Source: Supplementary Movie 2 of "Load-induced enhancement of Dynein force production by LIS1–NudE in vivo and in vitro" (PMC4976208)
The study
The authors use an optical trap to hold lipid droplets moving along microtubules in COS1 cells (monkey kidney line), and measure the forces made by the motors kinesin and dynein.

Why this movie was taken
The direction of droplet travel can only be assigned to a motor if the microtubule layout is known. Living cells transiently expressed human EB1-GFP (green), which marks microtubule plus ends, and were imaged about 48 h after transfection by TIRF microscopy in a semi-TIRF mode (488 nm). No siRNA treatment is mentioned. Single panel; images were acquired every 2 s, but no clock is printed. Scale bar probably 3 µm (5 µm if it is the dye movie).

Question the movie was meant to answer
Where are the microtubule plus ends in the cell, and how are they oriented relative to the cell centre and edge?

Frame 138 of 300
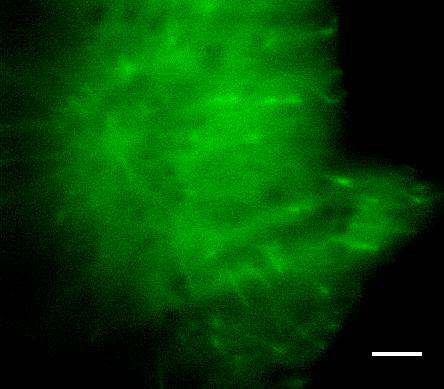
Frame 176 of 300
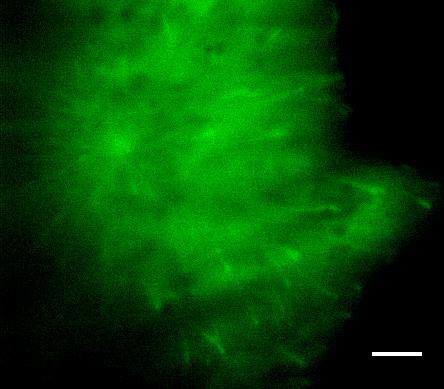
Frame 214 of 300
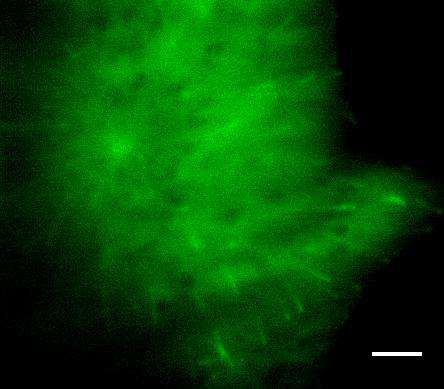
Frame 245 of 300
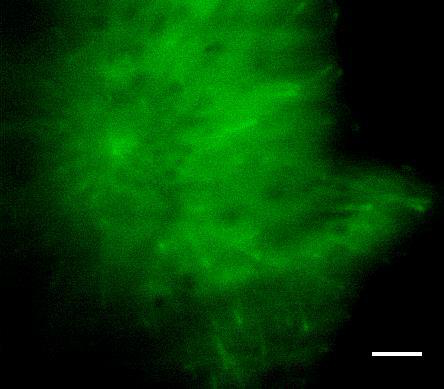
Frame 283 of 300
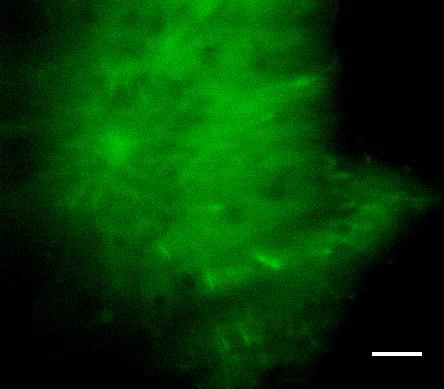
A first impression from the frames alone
A microtubule end deflected at the membrane runs along the concave margin, outside the easily seen edge, and enters the protrusion. Seen: an EB1-GFP end hooks at the upper margin around frames 138-163. A faint tip then lies progressively farther toward the protrusion, in the dim zone beyond the apparent edge (frames 171-274), and a thin tip reaches the protrusion's upper base by frames 283-300. It cuts across the concave corner and does not follow the bright edge. Inference: a very thin membrane veil or cortical actin arc probably spans the corner and guides the tip, so the array has an edge-parallel track where 'outward' and 'inward' lose their meaning for kinesin and dynein cargo. Established elsewhere: growing ends can be deflected and can follow actin or the cortex. The tip is faint and its identity across all frames is not certain.

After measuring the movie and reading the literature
Microtubule end route cuts across a cell's corner
In one monkey kidney cell, 3 of about 14 growing microtubule ends that reached one side turned and ran along it, and one of these routes crossed a dark inward corner to the base of a protrusion, possibly completed by more than one end.

In a radial microtubule array, plus ends grow outward and usually stop near the edge. The movie broadly shows this: 118 of 121 moving EB1 comets head away from the bright centre, which I placed by eye. The question is what happens at one concave corner.

What could not be tested comes first. No membrane or actin was imaged, and the background is clipped to zero, so the cause of the turn and the content of the corner are inferred.

The route itself is real. A comet leaves the cell interior at about frame 85, meets the straight margin at about 130-140, turns from about 19-27 to 63-69 degrees, and advances through the dark zone, about 13 px outside the lowest edge contour. Signal reaches the protrusion's upper base by frame 295. Between frames 146 and 232 the brightest point moves in order (r = 0.95; best of 5,000 shuffles 0.38; early-frame control -0.11). The edge contour does not advance.

Three results narrow the claim. First, one unbroken tip is shown only to about frame 232. The front then drops back about 9 px and later jumps, and late order is weak (r = 0.56). A relay of ends and one end that shrank and regrew fit equally well. Second, edge-following is a minority behaviour: of about 14 events at this margin, 3 move at least 10 px along it, 10 stay within 4 px, and 1 trailing end follows the same route for 5 px. Third, the other two turning ends go up, away from the corner; the high hook near frame 140-200 in the first reading is one of them.

The best explanation, about 70%, is deflection: an oblique end slows from 0.63 to 0.38 px per frame, bends and grows along a membrane too thin to be visible. Guidance by actin or an older microtubule, about 20%, is not excluded, and the fact that most ends do not turn leaves room for it. In another cell the dye movie shows microtubules along a concave margin, without polarity.

The source paper does not describe this. Its EB1 stills mark no edge tracks, and its notes admit local orientation uncertainty and limit analysis to droplets moving perpendicular to the edge, so its force data are largely protected.

The nearest paper opened, PMC1971230, reports that about 20% of microtubules in control myoblasts grow briefly on after contact with the cortex. PMC3641035 shows EB1 tracks parallel to a margin after Kif3a depletion. What remains new is one crossing of one concave corner in one cell.

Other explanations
1) Guidance by an actin arc or a pre-existing microtubule, as the main cause: about 20%. For: straight final line, a trailing end on the same route, reappearance on the same line after the reset, and most other ends at this margin do not turn. Against: nothing direct; not testable here.
2) Existing microtubule bends or is swept sideways instead of growing: about 5% for the route, more for the f262-271 jump. Against: spot moves along its own long axis at comet-like speed.
3) Neighbouring cell's process, ruffle or advancing lamella: about 4%. Against: ridge is traced back inside this cell; contour does not advance.
4) Noise or compression: <1%. Against: shuffle and early-frame controls.
Separate question, compatible with any of these: after f232, relay by two or more ends about 50%, shrinkage and rescue of one end about 50%; the pixels do not decide.

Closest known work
Nearest, opened: PMC1971230 (myoblasts, GFP-tubulin). About 20% of microtubules in control cells keep growing briefly (7.8 s on average) after reaching the cortex and bend; most continue when EB3 is depleted. Same: a minority grows on after contact, as in 3 of about 14 here. Differs: no concave corner, no entry into a protrusion.
Opened: PMC3641035 (MDCK). EB1-YFP tracks run parallel to the wound margin after Kif3a depletion, perpendicular in controls. Same: EB1 ends parallel to an edge. Differs: depleted cells, wound edge.
Abstract only: PMC4790857, bends can form by pinning and pulling without a boundary; PMC3784444, MACF1 guides microtubule growth along actin; PMC4421749, tau lets microtubules grow along actin bundles in vitro.
Left as new: one route crossing a concave corner into a protrusion base.

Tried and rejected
Single unbroken tip over f138-300: not upheld (reset, jump, late r = 0.56). General edge-following: not upheld (10 of about 14 events stay). Local tracker lost the tip from f265, late positions unused. Corner brightness cannot test for a membrane sheet: clipped to zero. s12.mov and s13.avi, captioned EB1 and tubulin, and s4.avi are bright-field; s2.mov is the dye movie. Searches on concave or non-adhesive edges gave no direct match; the search reaches only open papers.

